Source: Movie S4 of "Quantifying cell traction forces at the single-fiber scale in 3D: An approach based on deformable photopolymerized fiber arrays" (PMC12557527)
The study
The authors print multilayer arrays of suspended hydrogel fibers by two-photon polymerization, coat them with fibronectin, seed cells on them and use the position of each fiber to calculate the forces cells exert in 3D.

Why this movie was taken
It belongs to a pair testing how a fabrication setting, voxel exposure time, affects fibers under many cells; this one has fibers made with high exposure, the other low exposure. Human umbilical vein endothelial cells (HUVECs) expressing Lifeact-GFP, which labels actin, sit on a scaffold with two layers of 200 µm-long fibers, one layer orthogonal to the other. Cell colour codes height: purple/magenta = lower plane, cyan/blue = upper plane. Red = fibers, coated with far-red labelled fibronectin; the thick red bands at the edges are probably the supporting walls (not labelled). Spinning-disk microscopy, single panel. Printed clock 00:00 to 08:00 (h:min), 161 frames, so about 3 min apart. Time since seeding is not stated. Scale bar 20 µm.

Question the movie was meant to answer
How do the cells behave on the two fiber layers over 8 h, and do the high-exposure fibers change shape or position, and if so how much?

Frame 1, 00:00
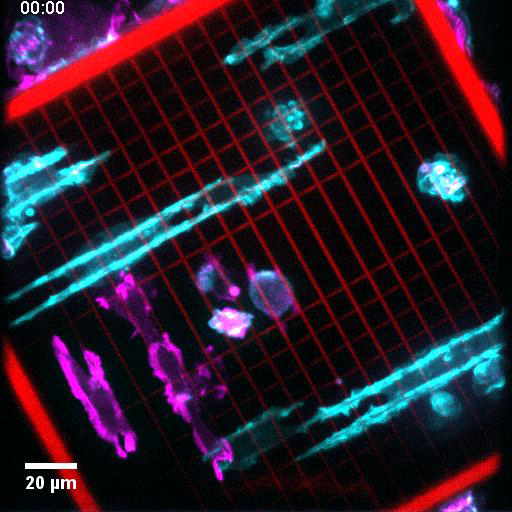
Endothelial cells normally grip matrix through integrins and pull on it with actomyosin. Here HUVECs meet fibronectin only as thin suspended fibers, in two orthogonal layers, so they must adhere along lines and bridge the gaps. Lifeact-GFP reports their F-actin. A fiber bends when pulled sideways, and its displacement can be converted to force if its mechanics are known. Longer voxel exposure probably crosslinks the hydrogel more and stiffens it; in other two-photon-printed gels, modulus rises with laser power [PMC4730236]. So the test is whether these fibers hold their shape under many cells for 8 h.

Many cells have already spread and taken their direction from the layer they occupy. Upper-plane cells stretch along neighboring parallel fibers, one structure exceeding 100 µm, with dense F-actin along each edge and a dimmer cell body slung between. These edges are probably adhesion-anchored actin bundles, though adhesions are unlabelled. Lower-plane cells run roughly perpendicular, with forked, actin-rich ends suggesting protrusions on separate fibers. Other cells remain compact, some smooth and some knobbly with actin-rich surfaces; they could be newly attached, dividing or dying, and some span both heights. Most visible fibers are straight and evenly spaced at about 10 µm, but the two upper fibers under the long structure already stand only 7.7 µm apart at mid-span, so the cell is probably drawing them together.

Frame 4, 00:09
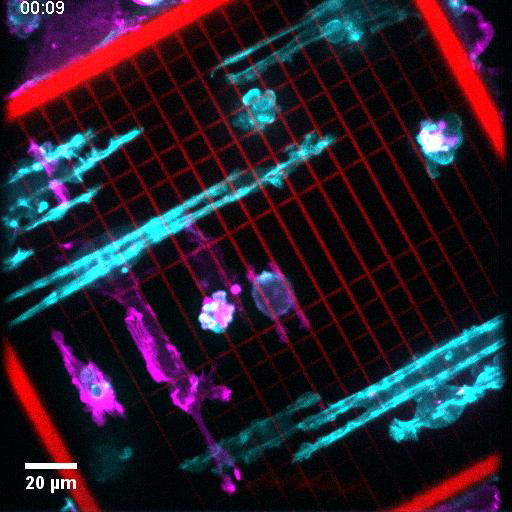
The HUVECs are remodeling their grip within minutes, and the long upper-plane structure is visibly bending the fibers it holds. Its two F-actin edges draw together step by step until they nearly touch mid-span, while the ends toward the wall hold their spacing. The two labelled fibers beneath follow, closing from 7.7 to about 5.5 µm at mid-span by 00:09 and staying about 9 µm apart near the wall. So the edges are not merely slipping inward: tension across the cell, probably actomyosin, is pulling two end-anchored fibers toward each other. Fibers without cells show no clear shift.

Other cells are extending. The smooth round cell lengthens thin processes along two lower fibers, and a compact cell beside the other long upper-plane structure spreads into an elongated, ruffled shape. Near the left edge, an upper-plane cell gains an actin-rich strip along the lower layer, probably its own protrusion gripping both planes. One lower-plane cell instead shortens and thickens by 00:09, probably after its far end let go. The knobbly cells reshape their lobes between frames and shift position, which favors active blebbing; their fate is unclear.

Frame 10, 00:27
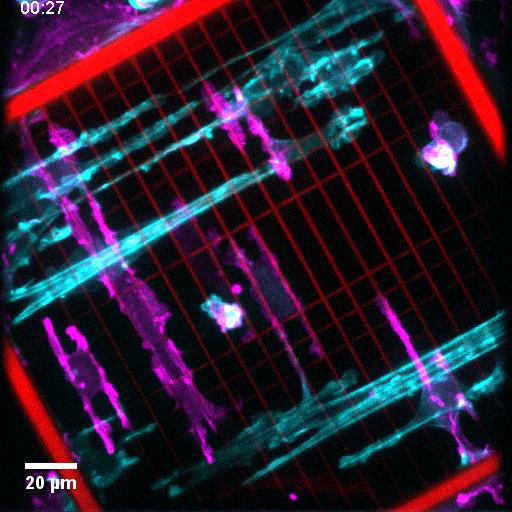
The HUVECs are spreading fast onto both layers, and some cells let go and regrip. The lower-plane cell that was shortening rounds into a blebbing ball by 00:15, then respreads along two fibers with actin-rich rails by 00:27. A knobbly cell near the upper wall also spreads from 00:15, first along upper fibers, then sending strips along the lower layer. Blebbing here is therefore compatible with live, respreading cells, although two other knobbly cells stay compact.

Fiber contact seems to guide growing actin: the smooth round cell flattens between two lower fibers and reaches toward the long upper structure, while the ruffled cell beside the other upper structure sends a strip both ways along one lower fiber, from about 33 µm at 00:15 to 75 µm by 00:27, ending at the wall. Actin-rich extensions meet beneath that upper structure, though whether they join is unclear.

The long structure's edges stay pinched together mid-span and splayed toward the wall. The two fibers it grips close to about 3.9 µm by 00:15 and 2.7 µm or less by 00:27, consistent with sustained inward tension. Lower fibers shift by no more than about 0.5 µm, so bending is confined to where cells pull.

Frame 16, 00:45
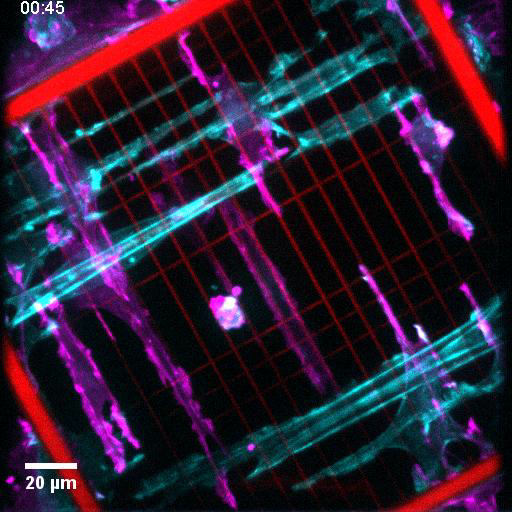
The HUVECs are turning loose contacts into aligned, two-edged grips, and one of the two remaining knobbly cells now proves viable. The one near the right wall blebs through 00:36, then runs out along the lower fibers to about 55 µm by 00:45, with blebs still on its body. Integrin engagement with fibronectin probably lets actin polymerization and adhesion take over from cortical contraction. The other knobbly cell keeps blebbing without spreading.

The long upper-plane structure parts between 00:36 and 00:45. Its far segment advances about 20 µm along upper fibers while its rear pulls back to a taut, actin-rich tip, as a migrating cell would. So the structure noted earlier as one unit was probably at least two cells end to end; a tearing cell is less likely.

The smooth cell has become a ribbon along two lower fibers and is now squeezing them together: from 00:36 each moves inward, by 1.6 and 2.1 µm at 00:45, so their gap shrinks from 10 to about 6 µm. Spreading thus turns into lateral pull within about 20 min. Webs with inward-curved edges near both side walls suggest tension between anchors. Lower fibers without cells stay straight.

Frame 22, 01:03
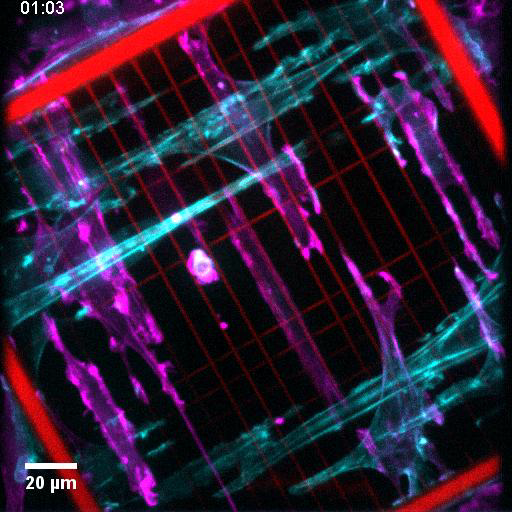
The HUVECs are switching fiber partners, building new two-rail grips while older extensions let go. The cell spanning both planes near the center turns a single spike into a ruffled lower-layer front that reaches about 20 µm farther and ends as actin-rich prongs on neighboring fibers. Probably one protrusion finds a fiber, then actin assembly and adhesion secure the next.

The far segment of the parted structure stays tethered at its rear until 00:51, then collapses into a compact patch by 00:54. Actin-rich strips then run along lower fibers there, so this cell probably changed layers, though its boundary with the spreading cell near the right wall is unclear. That neighbor loses its blebs and forks along two fibers, to about 85 µm.

Near the left wall, a long lower-layer extension thins to a thread, resembling a retraction fiber. The knobbly cell lurches about 20 µm, mostly after 00:54, leaving a fragment; its viability remains uncertain.

The lower-right cell is now bending fibers. Where its prong hooks a neighboring lower fiber, that fiber's long bare stretches tilt toward the cell, by about 2.3 µm at 01:00. The ribbon holds its own two fibers about 2 µm in from rest. So pull on one short contact displaces a whole fiber span.

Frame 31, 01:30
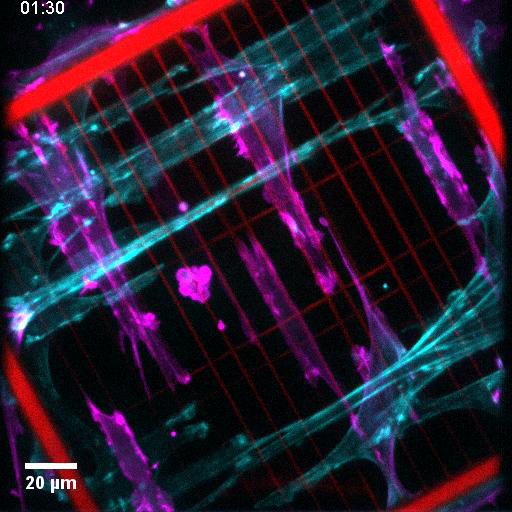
The HUVECs are recycling fibers as tracks, with new actin entering stretches that other cells have left. The remaining part of the long upper structure grows back along the fibers vacated when its far segment left, advancing about 35 µm, mostly by 01:18, to reach the cell near the right wall. That cell loses its long lower prongs and shortens. Another strip follows an upper fiber near the left wall and becomes two-edged by 01:30.

The lower-plane cell at lower left shows whole-cell migration: its rear moves about 33 µm while its front leaves view, roughly 1.2 µm/min. The thread from its neighbor withdraws after 01:12, supporting a retraction fiber.

At lower right, F-actin bundles brighten and fan from a narrow waist toward the wall. Myosin-driven pull probably gathers fibers or off-fiber cables here; the actin hides which. The bare fiber this cell had hooked springs back when the prong lets go: still 1.8 µm off at 01:09, it is within 0.1 µm of its starting line at 01:12 and stays there. These high-exposure fibers therefore yield by micrometers but recover elastically within one frame interval. Fibers still gripped by the ribbon stay drawn in. The knobbly cell still blebs without spreading.

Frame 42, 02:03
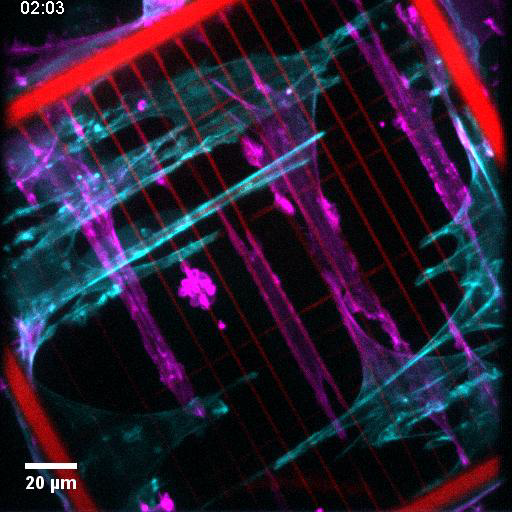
The HUVECs are trading long grips for new ones, and the long upper-plane structure now loses its distal hold. Its far end still reaches toward the right wall at 01:51, but by 01:57 it has dropped back about 30 µm to two straight, actin-rich tips. So quick a loss suggests adhesions failing under tension, although actin disassembly could contribute. Beyond the tips the two upper fibers return close to their starting spacing, about 9 µm near the wall, but they still converge to one line at mid-span where the cell holds them, so release lets only the freed part relax.

The central lower-layer front follows the opposite course, moving onto neighboring fibers and surging, mostly after 01:48, until it nears the lower-right cell. One lower fiber beneath it is pulled sideways further, from 2.3 µm at 01:27 to 3.7 µm by 02:03. The lower-right cell loses most of its bundle fan and holds concave, actin-lined edges, as expected for a contractile cell pinned at few anchors. New prongs also enter upper fibers from the right wall.

At left, the forked cell drops one prong between 01:57 and 02:03 while the other advances. The lower-left migrant nearly leaves view, keeping its earlier pace. The knobbly cell sends out a brief process at 01:36, draws it back by 01:42 and keeps blebbing.

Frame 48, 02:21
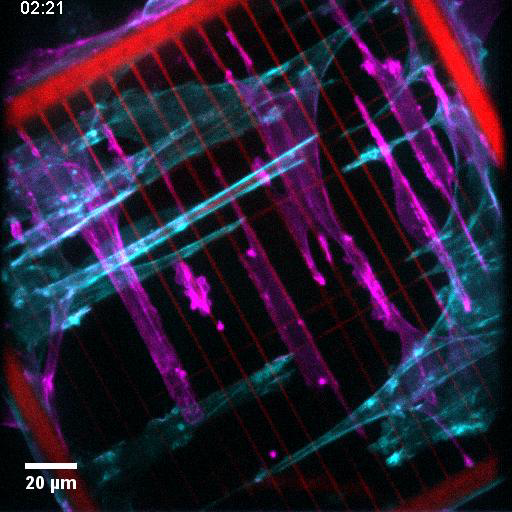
A suspended HUVEC apparently lands on the array, showing the full sequence from capture to polarized grip. Nothing occupies that gap at 02:03, yet by 02:06 a blebbing ball about 20 µm wide spans both planes, most likely settling from the medium or detached from elsewhere. By 02:12 it sends actin-rich protrusions both ways along a lower fiber while its body still bulges. By 02:21 it spans roughly 90 µm and has flattened, with an upper-layer strip at the crossing. Integrin binding probably triggers actin assembly along the fiber, outcompeting cortical blebbing. This supports newly attached as one origin of the earlier compact cells.

At lower left, the web pinned to the wall lets go after 02:06; the cell then draws onto upper fibers, its front advancing about 15 µm. The central lower-layer sheet narrows and splits into prongs, and the fiber it had bent most relaxes partway, from 3.7 to 2.3 µm by 02:12; new prongs extend oppositely toward the upper wall. The knobbly cell lengthens slightly along a fiber by 02:21, perhaps starting to spread. Fibers at the newcomer stay within about 0.3 µm of their starting lines, so early spreading exerts little sideways pull.

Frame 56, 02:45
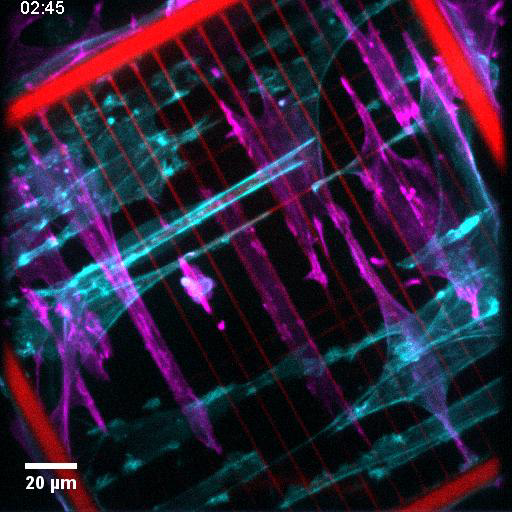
The HUVECs show both halves of the grip cycle at once, and a large upper-plane sheet now fails. Its smooth, inward-curved edge persists to 02:36, as in a cell pulled taut between anchors, but by 02:42 the sheet is ragged and its end has fallen back about 40 µm. Abrupt loss after slow narrowing suggests its far adhesions gave way, with actomyosin drawing in the rest. The long upper-plane structure keeps both tips in place, so release is local.

Elsewhere cells advance. The newcomer widens across several lower fibers after 02:33, from a line into a concave-edged sheet. At lower right, a ragged upper-plane front follows fibers about 45 µm, near 2 µm/min. At left, lower-layer prongs extend beneath an upper-plane cell.

The knobbly cell stays compact and blebbing, so its lengthening at 02:21 was not the start of spreading. Two actin tips approach each other along one upper fiber, and the bare stretch between them looks straight.

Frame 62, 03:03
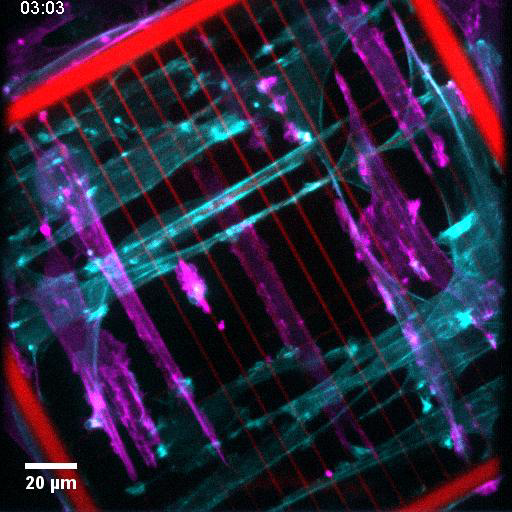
The HUVECs are retaking fibers as fast as they give them up, and one release now shows how these fibers recover. The central lower-layer cell withdraws: its long prongs, still present at 02:51, are gone by 02:54, its sheet narrows, and by 03:03 only actin-rich clumps remain toward the upper wall, suggesting lost adhesion and cortical contraction. In the same interval the lower fiber it had held bent springs back from 2.5 to 0.7 µm, and it is within 0.1 µm of its starting line by 03:03. After more than an hour of pull the bend leaves no trace, so the fiber behaves elastically.

Two cells also meet end to end on one upper fiber. Their actin tips close a gap of roughly 18 µm, mostly after 02:51, and form a nearly continuous strip by 03:00. Cadherin junctions could stabilize such contact, but they are unlabelled and the cells may only abut.

The upper-plane sheet that failed by 02:42 regains about 30 µm and a smooth, taut edge, so its release was reversible. At lower left, a ragged lower-layer front runs nearly 40 µm along fibers, about 2 µm/min, becoming two-edged beside an older prong. The knobbly cell reshapes its blebs but still does not spread.

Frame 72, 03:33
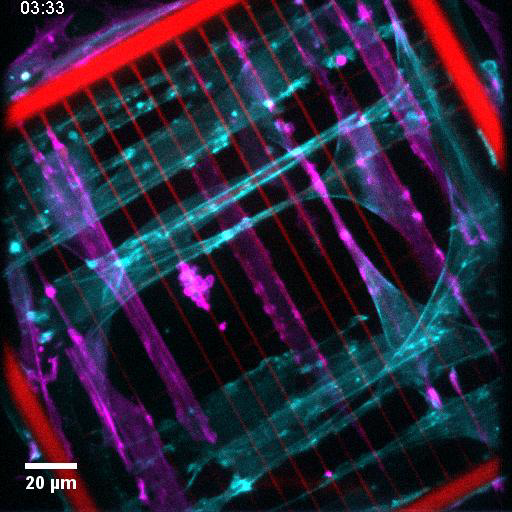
The HUVECs are coupling the two fiber layers into tensioned webs. Where the long upper-plane structure crosses a right-hand lower-layer cell, a small triangular web grows from 03:12 into a smooth, inward-curved F-actin edge, as expected for contractile cortex slung between anchors. Height coding cannot show whether one cell grips both layers or two are joined. The structure's other edge becomes continuous with actin-rich strips from the right wall, mostly after 03:27, regaining the reach lost by 01:57.

The withdrawn central cell's clumps, still trailing a beaded thread at 03:09, draw into a ball by 03:12, suggesting the thread let go. By 03:18 a strip fills roughly 40 µm of that lower fiber, fast enough to suggest the ball respreads while the lower-right prong meets it.

Right-hand prongs advance about 35 µm along lower fibers. At lower left, the ragged front leaves view while its rear narrows, indicating whole-cell migration. The knobbly cell still blebs, and exposed fibers stay nearly straight.

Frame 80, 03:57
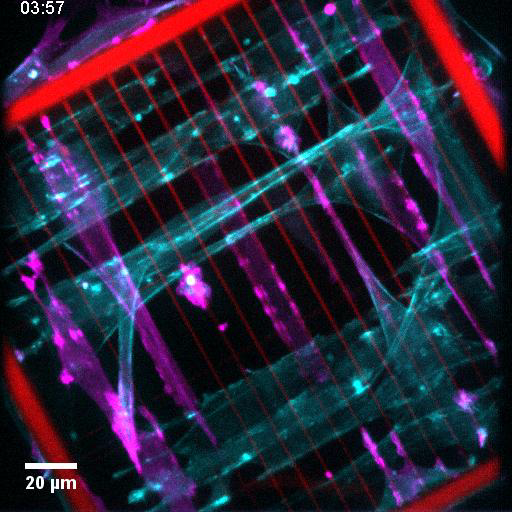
The HUVECs are tightening their links between the two fiber layers. At left, the broad sheet joining the long upper-plane structure to a lower-layer cell narrows, mostly between 03:42 and 03:48, into a straight F-actin strut about 40 µm long by 03:57. Its height coding grades from upper to lower plane and it follows no fiber, so it is probably cell material under actomyosin tension between the layers. Whether one cell or two form it is unclear.

Beside it, the cell along the left wall loses its upper tether by 03:48 and merges visually with its lower-layer neighbor. Its last lower prong is still stretched at 03:54 and collapses to a knob by 03:57, while actin-rich tips advance along neighboring fibers, consistent with fiber switching.

Near the upper wall, the central lower-layer strip withdraws roughly 20 µm into actin-rich clumps. New prongs enter lower fibers at lower right. The knobbly cell still blebs, and exposed fibers remain nearly straight even near the strut, though its anchorages are hidden by actin.

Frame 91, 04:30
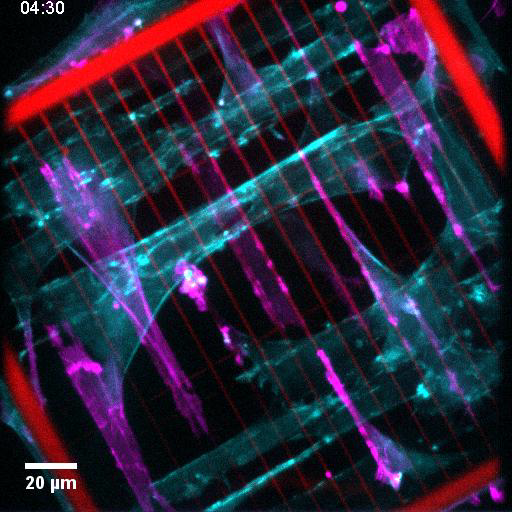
The HUVECs are converting narrow links between layers into broad, tensioned webs while abandoning other grips. At left, the strut did not keep tightening. From 04:09 upper-plane cell material spreads down beside it, and by 04:30 a sheet with a smooth, inward-curved F-actin edge reaches the lower-layer cell, probably sharing load across a wider contact. That lower cell's upper end holds until 04:18, then withdraws about 25 µm, leaving a transverse actin-rich band, as expected when rear adhesions fail and cortex contracts.

At lower right, two prongs become one strip advancing about 35 µm, roughly 1 µm/min, while the web at its rear narrows and leaves the wall, so this is whole-cell migration. A right-hand lower strip collapses mostly after 04:18, widening a concave-edged gap. New cell material enters from the upper wall by 04:12 and beside the right wall by 04:18.

The knobbly cell is contacted rather than spreading. From about 04:03 an actin-rich protrusion emerges at the edge of the upper-plane sheet near the lower wall, grows along the knobbly cell's own fiber, passes the fragment it left earlier and touches it by 04:18, then thins into beads by 04:30. Probably a neighbor probed the fiber and withdrew. Bare fibers stay straight.

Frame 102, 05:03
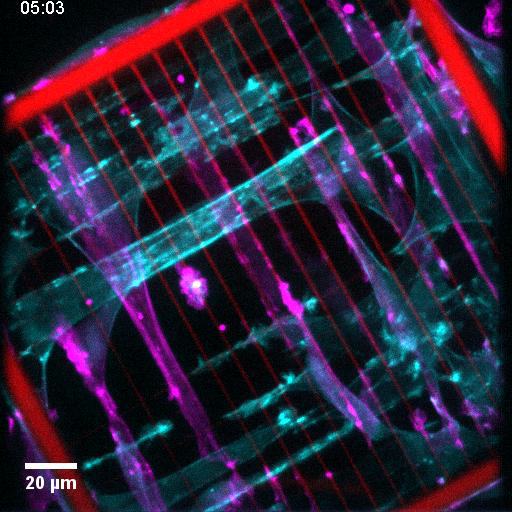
The HUVECs are coupling front advance to rear retraction along the fibers, rebuilding some bridges while others fail. The lower-right migrant leads with an actin-rich strip on one lower fiber, gaining about 30 µm by 04:51 and meeting the central lower-layer cell. Its front then stalls and thickens while its bulky body and wall-side rear follow, as expected when protrusion comes first and contractility hauls the body afterwards.

At right, the strip that had collapsed regrows about 25 µm down its fiber, ruffling at the tip, and splits the concave-edged gap by reaching the cell beyond. The long upper-plane structure loses its distal reach early, ending in a blunt tip, yet its F-actin bundles become more distinct, consistent with a shorter cell still under tension.

At left, the web between layers did not keep spreading: it recoils after 04:48, so the load sharing proposed earlier was brief. The last beads of the neighbor's protrusion beside the knobbly cell disappear by 04:51, and that cell stays compact. Most bare lower fibers stay within about 0.3 µm of their starting lines, but one fiber gripped by the right-hand cells starts to bow again, by about 1.5 µm at 05:00.

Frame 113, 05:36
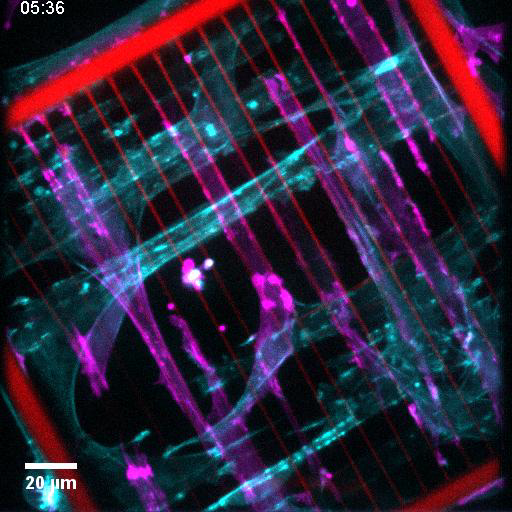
The lower-right HUVEC migrant is turning from one fiber direction to the other, anchoring a new front before it gives up the old rear. An actin-rich prong follows an upper fiber to the neighboring lower-layer cell by 05:15, stretching the body into a concave-edged triangle between three anchors. The old rear releases between 05:18 and 05:24, leaving a taut strap pulled toward the new contact. This order suggests actomyosin tension overcame the rear adhesions. Its actin-rich clump near the central cell persists, though the boundary there is unclear. From that contact region, a lower-layer strip runs about 35 µm toward the upper wall.

Near the left wall, the long lower-layer strip thins to a neck and parts by 05:21; thin material spans the gap again around 05:27–05:33 and is gone by 05:36. Both ends stay actin-rich, so two cells separating or one losing a tether fits. The long upper-plane structure narrows as its edges draw inward.

The knobbly cell shrinks into bright, rounded fragments after 05:24, now favoring death, probably apoptosis, though no death marker is present. At right, one lower fiber gripped by cells bows further, from 1.5 to 2.9 µm by 05:36, while most bare fibers hold their lines.

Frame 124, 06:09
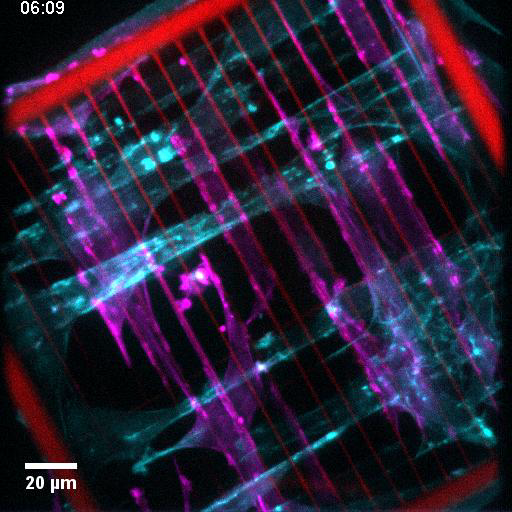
The HUVECs are breaking the balance of tension where the two layers meet. Next to the left-hand web, a lower-layer leg draws in its side sheet and still holds at 05:48, then lets go by 05:51 and recoils roughly 20 µm onto a neighboring fiber, its F-actin condensing into a bright cone that later thins to prongs. In the same 3 min the long upper-plane structure loses most of its distal bundle, and its actin becomes concentrated at the crossing. Its pull probably helped detach one anchor, and losing one may have unloaded the other, but the order is unresolved.

The lower-right migrant completes its turn: the taut strap shortens, the clump near the central cell shrinks to a thread, and the body follows its new front. Beside it, one lower-layer prong reaches the long structure by 05:57, and the fiber it follows is drawn sideways by 1–2 µm. Another reaches the fragmented knobbly cell by 06:03; the debris shifts afterwards, perhaps pushed or taken up.

At right, a long cell gathers into a dense, actin-studded body, suggesting contraction, and the bowed lower fiber there relaxes from 2.9 to 1.4 µm. The fibers bared by the left-hand recoil are too faint to judge finely.

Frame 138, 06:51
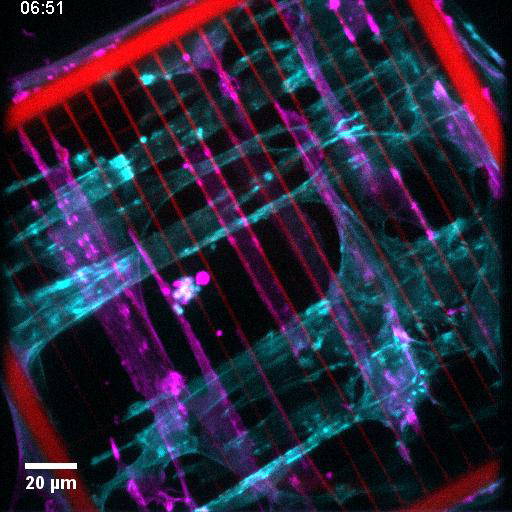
The HUVECs are reclaiming the fibers bared by the earlier recoil, so losing that anchor was reversible. Below the left-hand layer crossing, the recoiled lower-layer prongs fill in as a two-edged sheet by 06:24. Its ragged front then advances to meet the lower-layer migrant, about 25 µm in all, and ends in an actin-rich knob by 06:51. Fresh adhesions on fibronectin probably let actin assembly rebuild the grip within 40 min.

The migrant does the reverse. Its prong touching the dead cell's fragments withdraws by 06:24, leaving one bead, and its body draws back. The fragments remain clustered, which weakens the idea that they were being taken up. Upper-plane cell material with a ruffled edge spreads across the upper fibers vacated there.

At right, a lower strip withdraws and its neighbor forms a long, smooth, inward-curved edge by 06:45, consistent with actomyosin tension between remaining anchors. Gripped fibers yield again: the lower fiber beside the dead cell, held by the strip along it, is drawn sideways by about 2 µm, and two fibers at right by 1.5–1.8 µm. Untouched fibers keep their lines, so bending still follows cell attachment.

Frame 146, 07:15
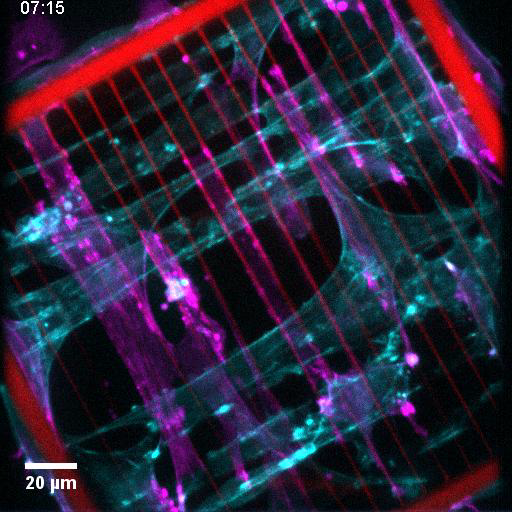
The HUVECs are resetting tension across the array, as one cell breaks free from its neighbor and others draw into taut webs. The lower-right cell, still continuous with the upper-plane sheet beside it at 06:51, thins at their shared region and is separated by about 07:06. Its body then shifts roughly 15 µm toward two advancing lower-layer prongs and contacts them by 07:15. Beaded threads are left behind, as expected when membrane stays stuck to fibers. The neighboring sheet joins the central upper-plane cell along a smooth, inward-curved F-actin edge, suggesting shared actomyosin load. As this web tightens, the lower fiber held by the leg across it bows from 1.3 µm at 07:00 to 2.5 µm by 07:12.

Near the left wall, an upper-plane cell's end holds until 06:54, then recoils about 35 µm into a knobbly, actin-rich clump, probably after adhesion loss.

The lower-layer strip widens around the dead cell's fragments, and the largest disappears between 07:00 and 07:03. Uptake, which endothelial cells can perform, becomes possible again, but detachment fits equally. This strip keeps its fiber pulled 2–3 µm out of line, visible in the bare segment above and below it.

